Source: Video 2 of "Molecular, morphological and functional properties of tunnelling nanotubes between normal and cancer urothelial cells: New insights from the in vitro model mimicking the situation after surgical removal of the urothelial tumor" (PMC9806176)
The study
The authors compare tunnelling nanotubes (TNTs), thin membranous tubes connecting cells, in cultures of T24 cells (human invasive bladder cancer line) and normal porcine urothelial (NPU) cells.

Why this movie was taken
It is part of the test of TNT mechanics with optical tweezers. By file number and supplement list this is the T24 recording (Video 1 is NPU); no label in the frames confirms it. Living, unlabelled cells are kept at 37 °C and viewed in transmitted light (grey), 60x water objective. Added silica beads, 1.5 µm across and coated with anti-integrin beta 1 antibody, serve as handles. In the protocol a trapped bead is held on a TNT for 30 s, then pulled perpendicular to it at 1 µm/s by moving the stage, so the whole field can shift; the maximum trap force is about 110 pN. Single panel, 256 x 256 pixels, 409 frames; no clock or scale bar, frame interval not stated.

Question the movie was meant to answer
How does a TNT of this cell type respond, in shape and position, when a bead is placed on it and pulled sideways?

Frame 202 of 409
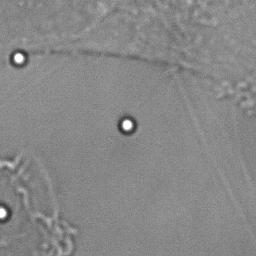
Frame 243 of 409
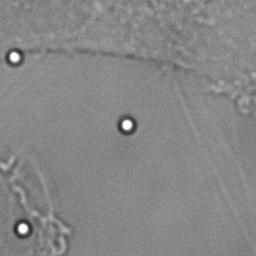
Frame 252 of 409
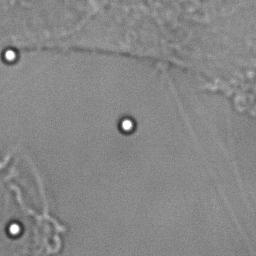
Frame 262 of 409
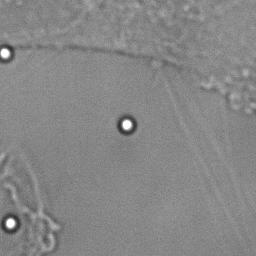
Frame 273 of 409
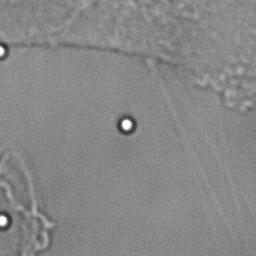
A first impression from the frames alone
Both rests relax to about the same residual load despite very different tether lengths. Measured in the notes: displacement falls from about 0.30 to 0.24 µm in the first rest (tether about 4.1 µm) and again from about 0.30 to 0.24 µm in the second (tether about 7.5 µm). Inference: the static load depends on membrane tension and not on length, so the membrane reservoir is not noticeably depleted. The extra fifth that appears only during movement is probably viscous or cortical drag. This gives a static and a dynamic part of the load within one recording.

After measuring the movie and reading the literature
Pulled nanotube holds similar load at two lengths
In one recording, a tether drawn from a cancer-cell nanotube and held at two lengths let the load on its bead sink by about a fifth both times, towards similar values that had not finished settling; the tubes met at angles near 120 degrees, as roughly equal tensions would give.

What cannot be tested comes first. There is one T24 nanotube, one tether, two lengths and one pulling speed, with no trap calibration. The cause of the relaxation and the state of the membrane reservoir therefore remain untested.

The measurement itself mostly holds. In 2 of 2 rests the bead offset falls by about a fifth, from 3.26 to 2.52 px and from 3.37 to 2.61 px. Camera shift, focus change and movement of a stuck bead are too small to explain it. A released bead in Video 1 is stable, though this movie has no free-bead stretch. The tether, visible only after averaging aligned frames, lengthens from about 44 to 82 px, roughly 5.7 to 10.5 µm by the figure's scale bar.

Two points go against the original wording. Neither rest reaches a plateau. At matched times the second rest is higher in six of six windows, by about 4% late on. The loads are similar, not shown to be the same. The absolute zero is also uncertain, because the offset does not point along the tether.

The geometry suggests why length matters little. In the second rest the three tubes meet at 120.3, 120.2 and 119.5°; in the first at 114.5, 121.9 and 123.6°. The same fit recovers synthetic junctions of other angles (5 of 5). Angles near 120° mean nearly equal tensions, as known for fluid membrane tubes. The tether load would then follow the nanotube's own tension. If tether tension alone had dropped by a fifth, the junction should have retreated about 7.6 px; within both rests it moved less than 1 px and not backward. That favours tension falling in tether and nanotube together, by inference.

Evidence against this reading exists. The first-rest angles imply a tether pulling about 8% harder than the arms, so nanotube tension may be some 13% higher in the second rest. The early load curve, which I first took as a constant-tension string, fits a straight line equally well, and I have withdrawn it. "Viscous or cortical drag" is possible, but drag confined to the tether fits the fixed junction poorly.

The paper shows V-bending and a Y-bifurcation and concludes that T24 nanotubes are tensed membrane tubes. In the text, Fig. 4 and both supplements read, there is no trace, hold or angle. Held tethers with a steady-state force are established in cells. Pontes 2008 was unavailable. I call this a new case of a known kind, of modest interest, in one nanotube.

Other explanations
1. First reader's account: static load set by membrane tension, no noticeable reservoir depletion, extra fifth viscous or cortical drag. For: late loads within ~4% despite 1.86-fold length. Against or missing: no plateau, small consistent rise, one speed only. Overlaps with the best account. Drag acting only in or on the tether is disfavoured by the junction not retreating; drag shared with the TNT is not. ~20%.
2. Incomplete relaxation plus a slowly rising TNT tension that happen to give similar readings. For: the rest 1 angles and 4% offset allow ~13% higher TNT tension in rest 2. Not excluded. ~10%.
3. Tether elasticity proportional to length. Against: length 1.86-fold, late load up ~4%. Under 3%.
4. Camera, stage or trap drift. Against: camera pattern stable, stuck bead 0.2 px, both decays start when the stage stops, free bead stable in another movie. Trap drift in this movie is untested and could account for the 0.1 px difference. As cause of the decays ~3%.
5. Bead bond slipping. For: not directly excluded. Against: after release the bead stays on the tube and retracts. ~4%.
6. Stokes drag on the bead: ~0.01 pN at 1 µm/s (calculation) and would end within a frame. Under 1%.

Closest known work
Nearest opened: PMC9887938, optical-tweezer tethers from fibroblasts and axons; force falls, then a steady-state force is read with the bead held still and assigned to membrane and cortical tension. Same: hold and static force. Differs: not a TNT; no two-length hold in the passages read.
PMC10339789 (opened): fluid membrane tubes under one tension meet at ~120°. Same geometry; differs: ER networks.
PMC8230032 (opened): static threshold plus velocity-dependent tether force and exponential relaxation, in neutrophils.
PMC3701085 (opened): steady-state tether force gives tension; cell bodies.
PMC9551289 (opened): AFM of HEK293 TNTs; tension reported to rise with TNT length; no side tether.
Pontes et al. 2008, cited by the source for TNT tethers and Y-branching, was not found in the open set and not read; it may already hold the force and angle analysis.
Left as new: only the instance, a hold at two lengths on a tether drawn from a T24 TNT, with measured junction angles.

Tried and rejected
String law before tether formation: withdrawn as evidence, since a straight line in stage travel fits as well, and its slope (2.4-3.1) and the knee angle (104-124°, depending on bead radius) are loosely fixed. Junction position as an absolute force gauge: rejected, it depends on tension ratios. Speed change at frame 262: registration artefact. Decay constants and plateaus: window-dependent. Registration jump after frame 377: the released bead, not the stage. Fit windows 330-376 in a check did not finish; a check covers them. Junction in moving windows (285-305) sits ~3 px from the rest position towards which it shifts on stopping; alignment smear is possible, so pull-to-rest shifts are not used.

